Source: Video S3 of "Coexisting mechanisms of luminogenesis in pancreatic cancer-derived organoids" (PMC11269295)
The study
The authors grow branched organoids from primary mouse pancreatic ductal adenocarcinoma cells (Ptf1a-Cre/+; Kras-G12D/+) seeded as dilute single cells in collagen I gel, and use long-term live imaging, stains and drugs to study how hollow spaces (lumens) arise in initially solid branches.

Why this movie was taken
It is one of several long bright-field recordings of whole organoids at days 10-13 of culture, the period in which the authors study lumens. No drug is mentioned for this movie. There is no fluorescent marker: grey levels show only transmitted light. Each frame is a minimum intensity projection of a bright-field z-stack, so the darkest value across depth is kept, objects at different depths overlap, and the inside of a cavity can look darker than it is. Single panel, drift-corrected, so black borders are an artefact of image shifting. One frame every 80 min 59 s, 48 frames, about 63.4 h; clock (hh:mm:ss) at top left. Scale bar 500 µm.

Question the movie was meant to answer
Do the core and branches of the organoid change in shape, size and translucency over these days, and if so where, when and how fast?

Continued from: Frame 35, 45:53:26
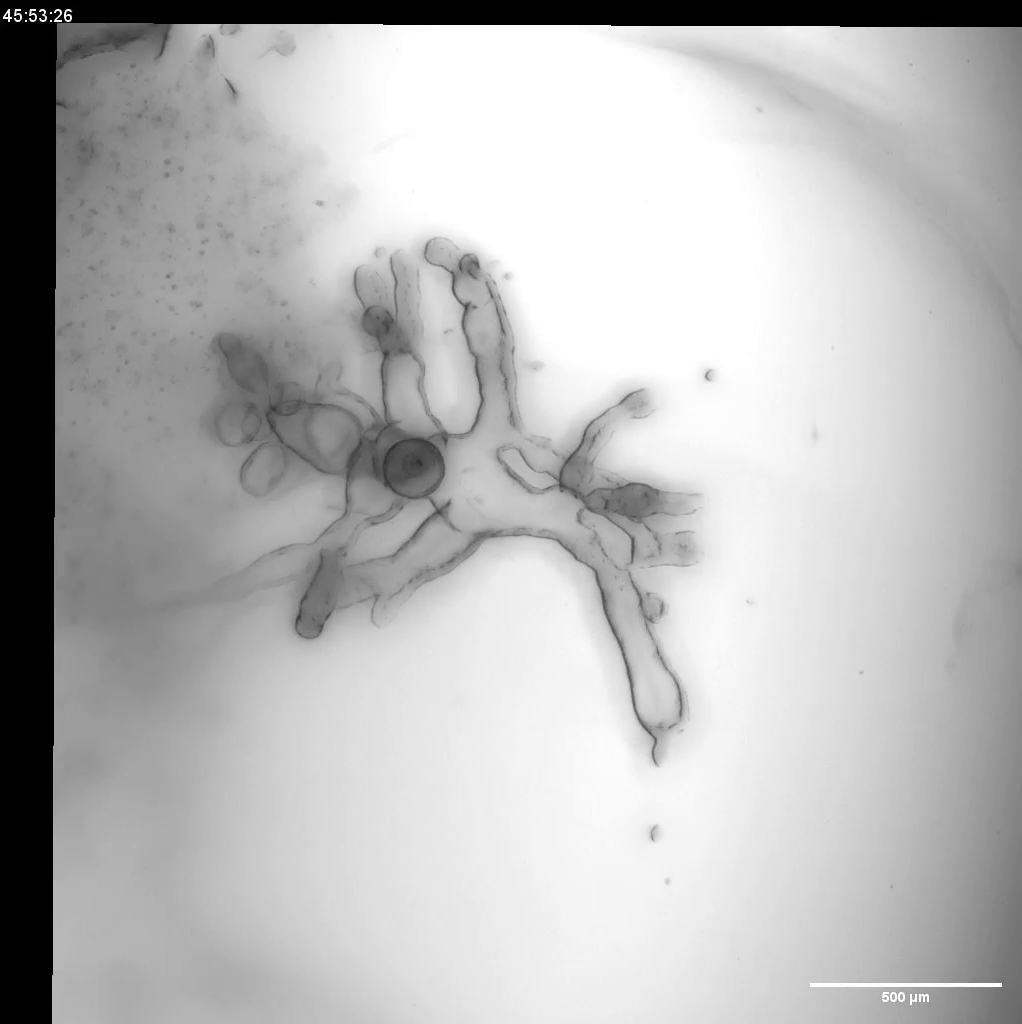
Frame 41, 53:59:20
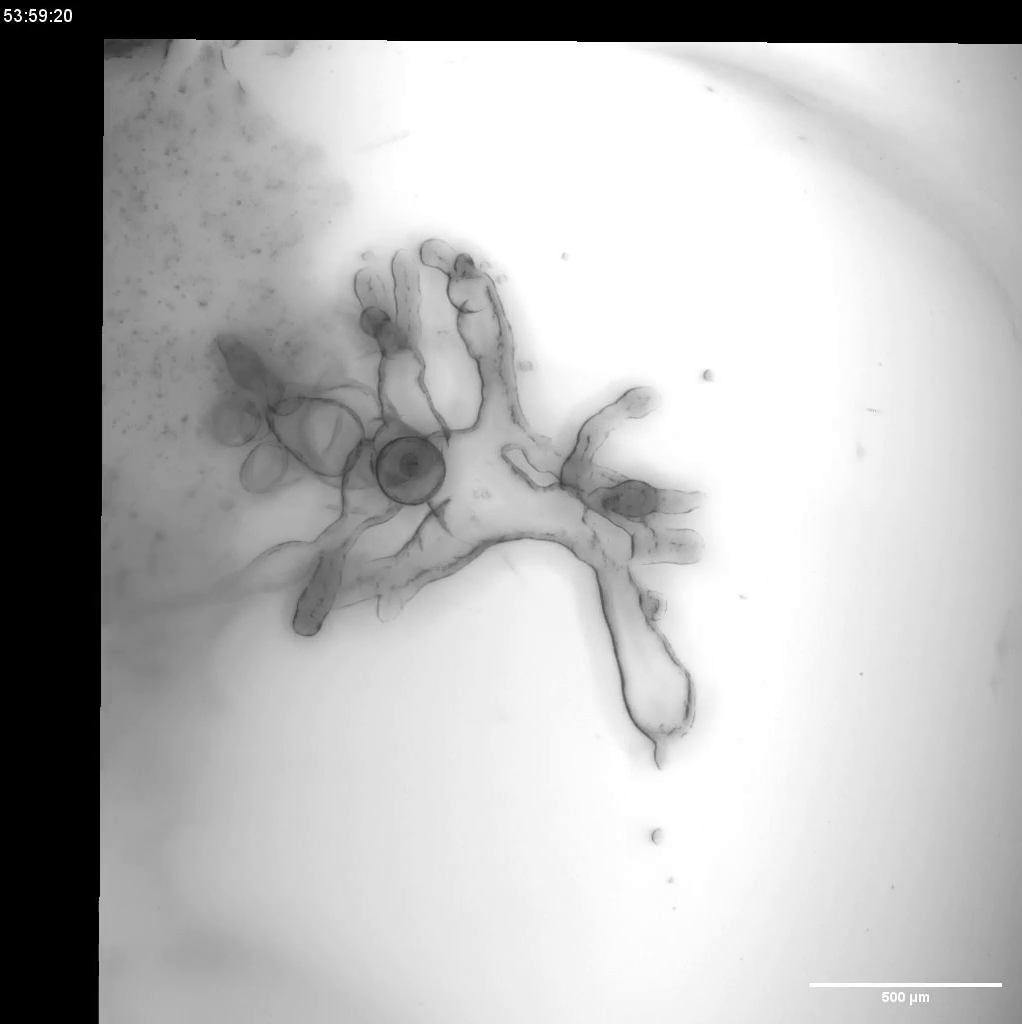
The organoid keeps inflating, but growth now concentrates in the distal longest strand and the core. The strand's bulb widens steadily from about 120 to 165-175 µm with no collapse, and the widening reaches farther back toward the side bud, as expected if fluid pressure opens the neighbouring stretch of the lumen. The narrow terminal nub persists and shifts outward by roughly 10 µm. The central trunk widens from about 135 to 165 µm, encroaching on the gap beside it.

Elsewhere inflation stops or partly reverses. The cyst on the core grows to about 190 µm by roughly 51 h and then holds. The clear space at the base of the uppermost broad branch peaks at about 70 µm near 46-48 h, then narrows to about 53 µm while its wall looks thicker; the lower trunk's space narrows slightly after 48 h. Fluid may be shifting between connected cavities or leaking out, though a small focus change could contribute.

The uppermost branch bulges on either side of a deepening notch with a dark inner line, perhaps a fold or septum between cavities. The dark oval in the side branch keeps enlarging and darkening, unlike the clear bulb. In other recordings from this study, darkening cores contain dying cells, so cell debris is a plausible content, but nothing here reports death.

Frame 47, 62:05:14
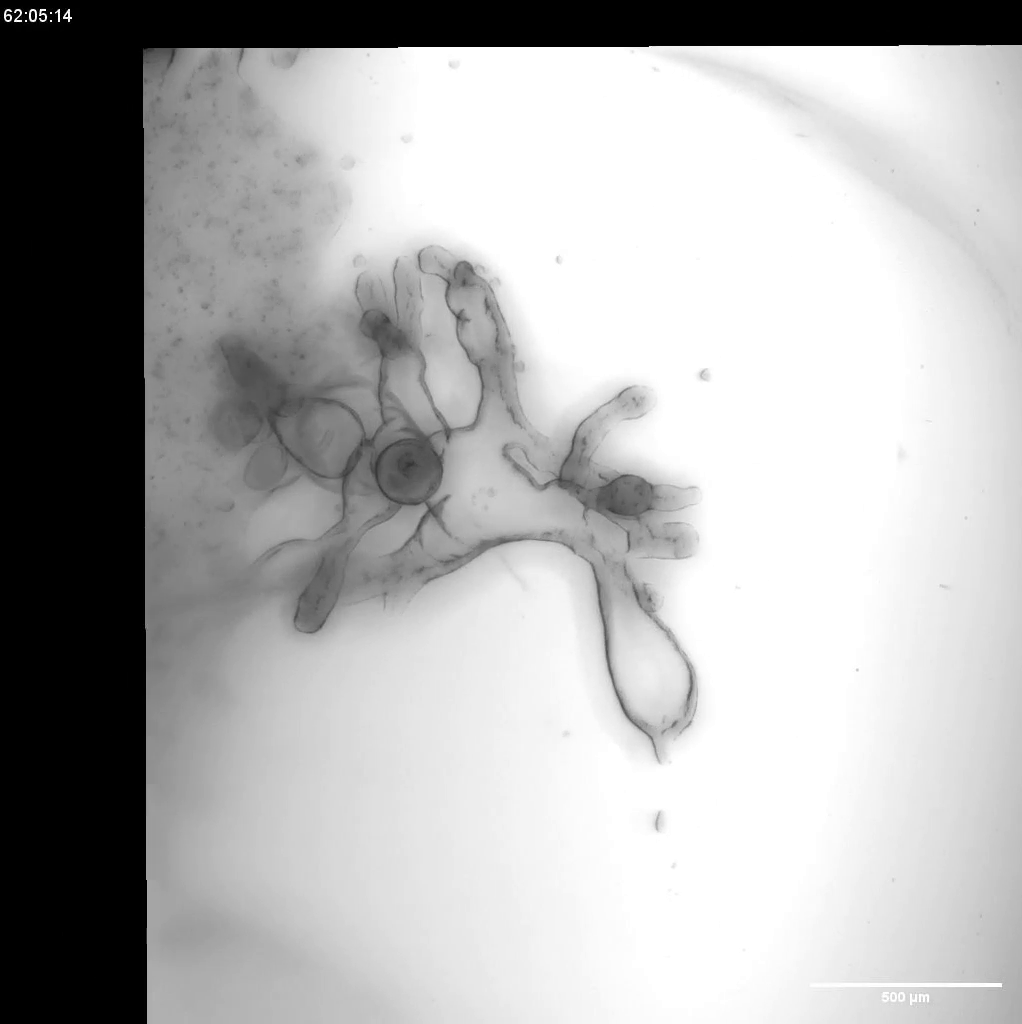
Inflation is now concentrated in the longest strand, while most other sites plateau or shrink slightly inside. Its distal bulb widens from about 165-175 to 205-215 µm, more slowly than before, and becomes pear-shaped above a still narrow neck. This suggests that its wall yields more easily than the neck, although local secretion could also differ. The cyst on the core no longer grows, at about 180-190 µm, so influx there may be balanced by leakage or resisted by wall and gel. The clear space at the base of the uppermost branch narrows further, from about 53 to 47 µm, leaving a neck beneath its bulging distal part; the lower trunk's space also shrinks. Within the uppermost branch, the dark line running in from the notch shortens, as if a septum between two cavities were receding.

The bulb no longer lengthens. Its nub moves roughly 10-15 µm inward and the bodies beyond it about 35-40 µm. The uppermost branch end draws in by about 20 µm. Lateral swelling could be drawing gel in along the strand's axis, or cell traction has resumed, so simple outward gel displacement no longer fits.

The core's slit narrows further as its borders approach. The dark oval reaches roughly 150 by 110 µm without clearing. A pale side bud under the lower trunk loses its rounded outline late; collapse is possible, but a focus shift could hide it.

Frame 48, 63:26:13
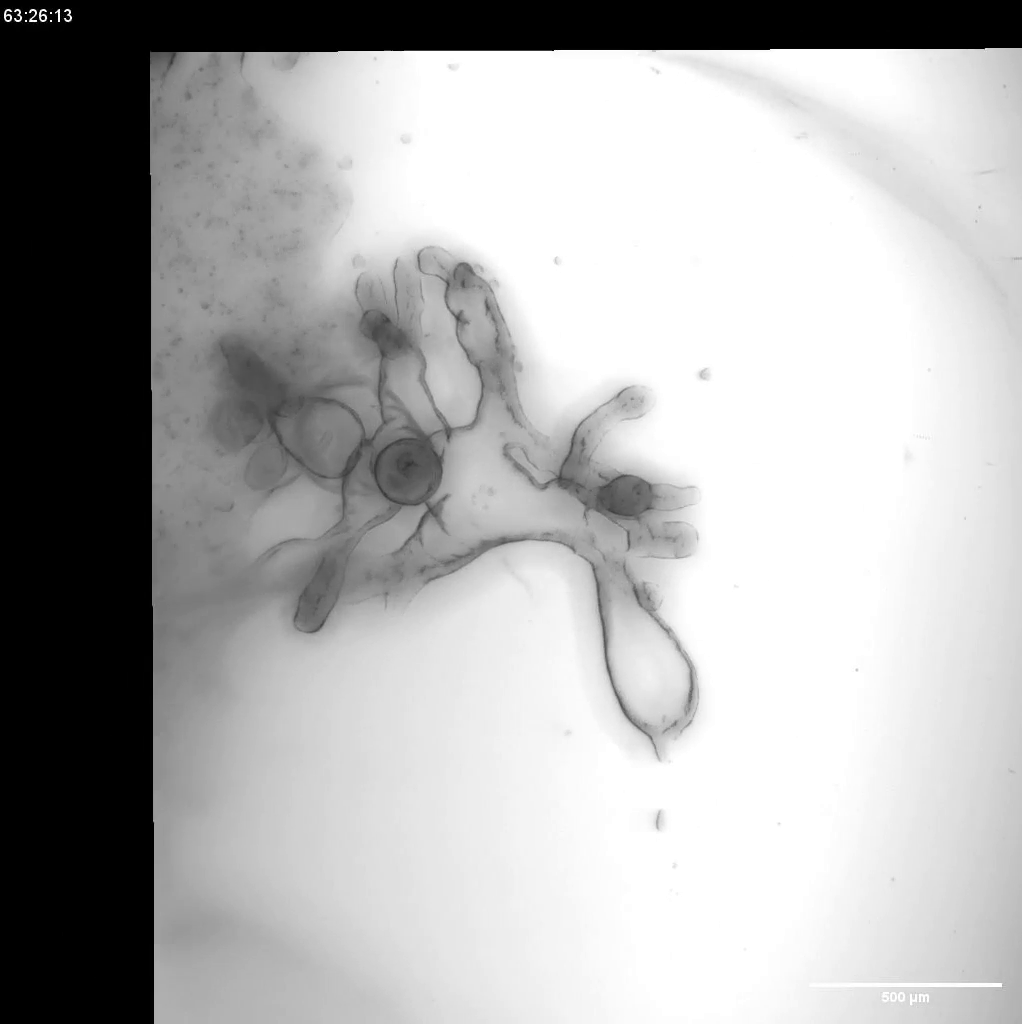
The organoid holds its inflated form through these last 81 minutes, with no visible rupture or collapse. The cyst on the core stays about 180 µm wide, and the oval chamber keeps its outline, so their walls are probably tight enough to retain fluid, with influx roughly matching leakage. The longest strand's bulb measures about 210-215 µm. A true plateau cannot be claimed there: at its recent rate it would widen only about 6 µm, near the detection limit. The nub and the bodies beyond it shift inward by less than 10 µm, too little to show continued traction.

Overall, the organoid first contracted, rounded its tips and thickened while still solid. From about 23-31 h its core cleared and internal lines appeared, and from about 31 h many branches hollowed and widened, fastest in the distal bulb. The cyst stopped growing near 51 h and some trunk spaces narrowed again while the bulb kept growing. One side branch swelled but stayed dark, and several stayed narrow. Fluid-driven lumen inflation remains the best explanation, but secretion and continuity between cavities were not shown.

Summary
The organoid is a branched epithelium whose cells grip collagen, pull on it, thicken into cohesive branches, then apparently seal around fluid. From 0 to about 22 h it contracted and thickened. Its longest strand drew in, by about 150 µm up to 31 h, and outlying bodies converged, consistent with actomyosin traction; most measured trunks widened by roughly 15-25% without clearing, and ragged ends became smooth buds. This matches a contractile thickening phase described for these organoids [PMC9445099]. Between 23 and 31 h long-range pulling faded, the core began to clear and dashed internal lines appeared along trunks.

From about 31 h the organoid swelled. The internal lines became borders of widening clear spaces. The longest strand became a bulb, reaching about 65-70 µm at 39 h, 120 µm at 45:53 and 205-215 µm by 62 h. The dense body on the core paled and grew like a cyst, from about 115 µm at 31 h to 160-170 µm at 45:53, then held at 180-190 µm from about 51 h. After 48 h the spaces in the uppermost branch's base and the lower trunk narrowed again. One side branch swelled into a dark oval that never cleared. Ion-driven water entry is the likeliest motor; rearrangement, proliferation and cell death may contribute.

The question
Yes: core and branches change shape, size and translucency, in steps. Contraction, tip rounding and solid thickening run from 00:00:00 to 21:35:44, when the lower trunk goes from about 68 to 85 µm. By 31:02:37 the core's centre has brightened from about 65% to 71% of the gel, and the opposite trunk from about 76 to 102 µm wide. At 39:08:31 the core is at about 80% and clear spaces line several trunks; by 53:59:20 it is near 85%, and the bulb, cyst and chamber have clear outlines. Swelling is fastest in the bulb, between 39 and 54 h, and continues there longest (compare 63:26:13). Several branches stay narrow.

The movie answers clearly for shape and size. For translucency it answers well in the core and bulb, less well on the side where the background darkens, because focus, background and depth projection alter grey levels. Fluid, secretion and connections between cavities are not shown directly.

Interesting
1. Contraction, tip rounding and thickening precede hollowing. Cells may need to stop invading and pack together before holding fluid. The order is clear; causation is a guess from one organoid, though blocking ROCK from the start prevents branched tubes forming in this system [PMC9445099]. Traction microscopy with polarity and junction reporters, plus myosin inhibition just before 31 h, could test it.

2. The cyst plateaus and two trunk spaces narrow while the distal bulb keeps widening above a narrow neck. This could mean separate compartments, or one connected lumen in which fluid moves toward the most yielding wall. I am confident of the timing, not the mechanism. Injecting dye into one cavity, puncturing one while watching the other, and inhibiting ion transport would distinguish these.

3. Clear and dark swellings coexist, and cavities may be merging. The side branch's dark oval may hold dead cells, while the inner line in the uppermost branch at 45:53:26 to 53:59:20 is shorter at 63:26:13, perhaps a receding septum. The core's slit narrows too, but there neighbouring walls may simply approach. Confidence is low because of overlap and focus. Imaging membrane, apical and caspase reporters in three dimensions could show what fills the oval and whether walls open.

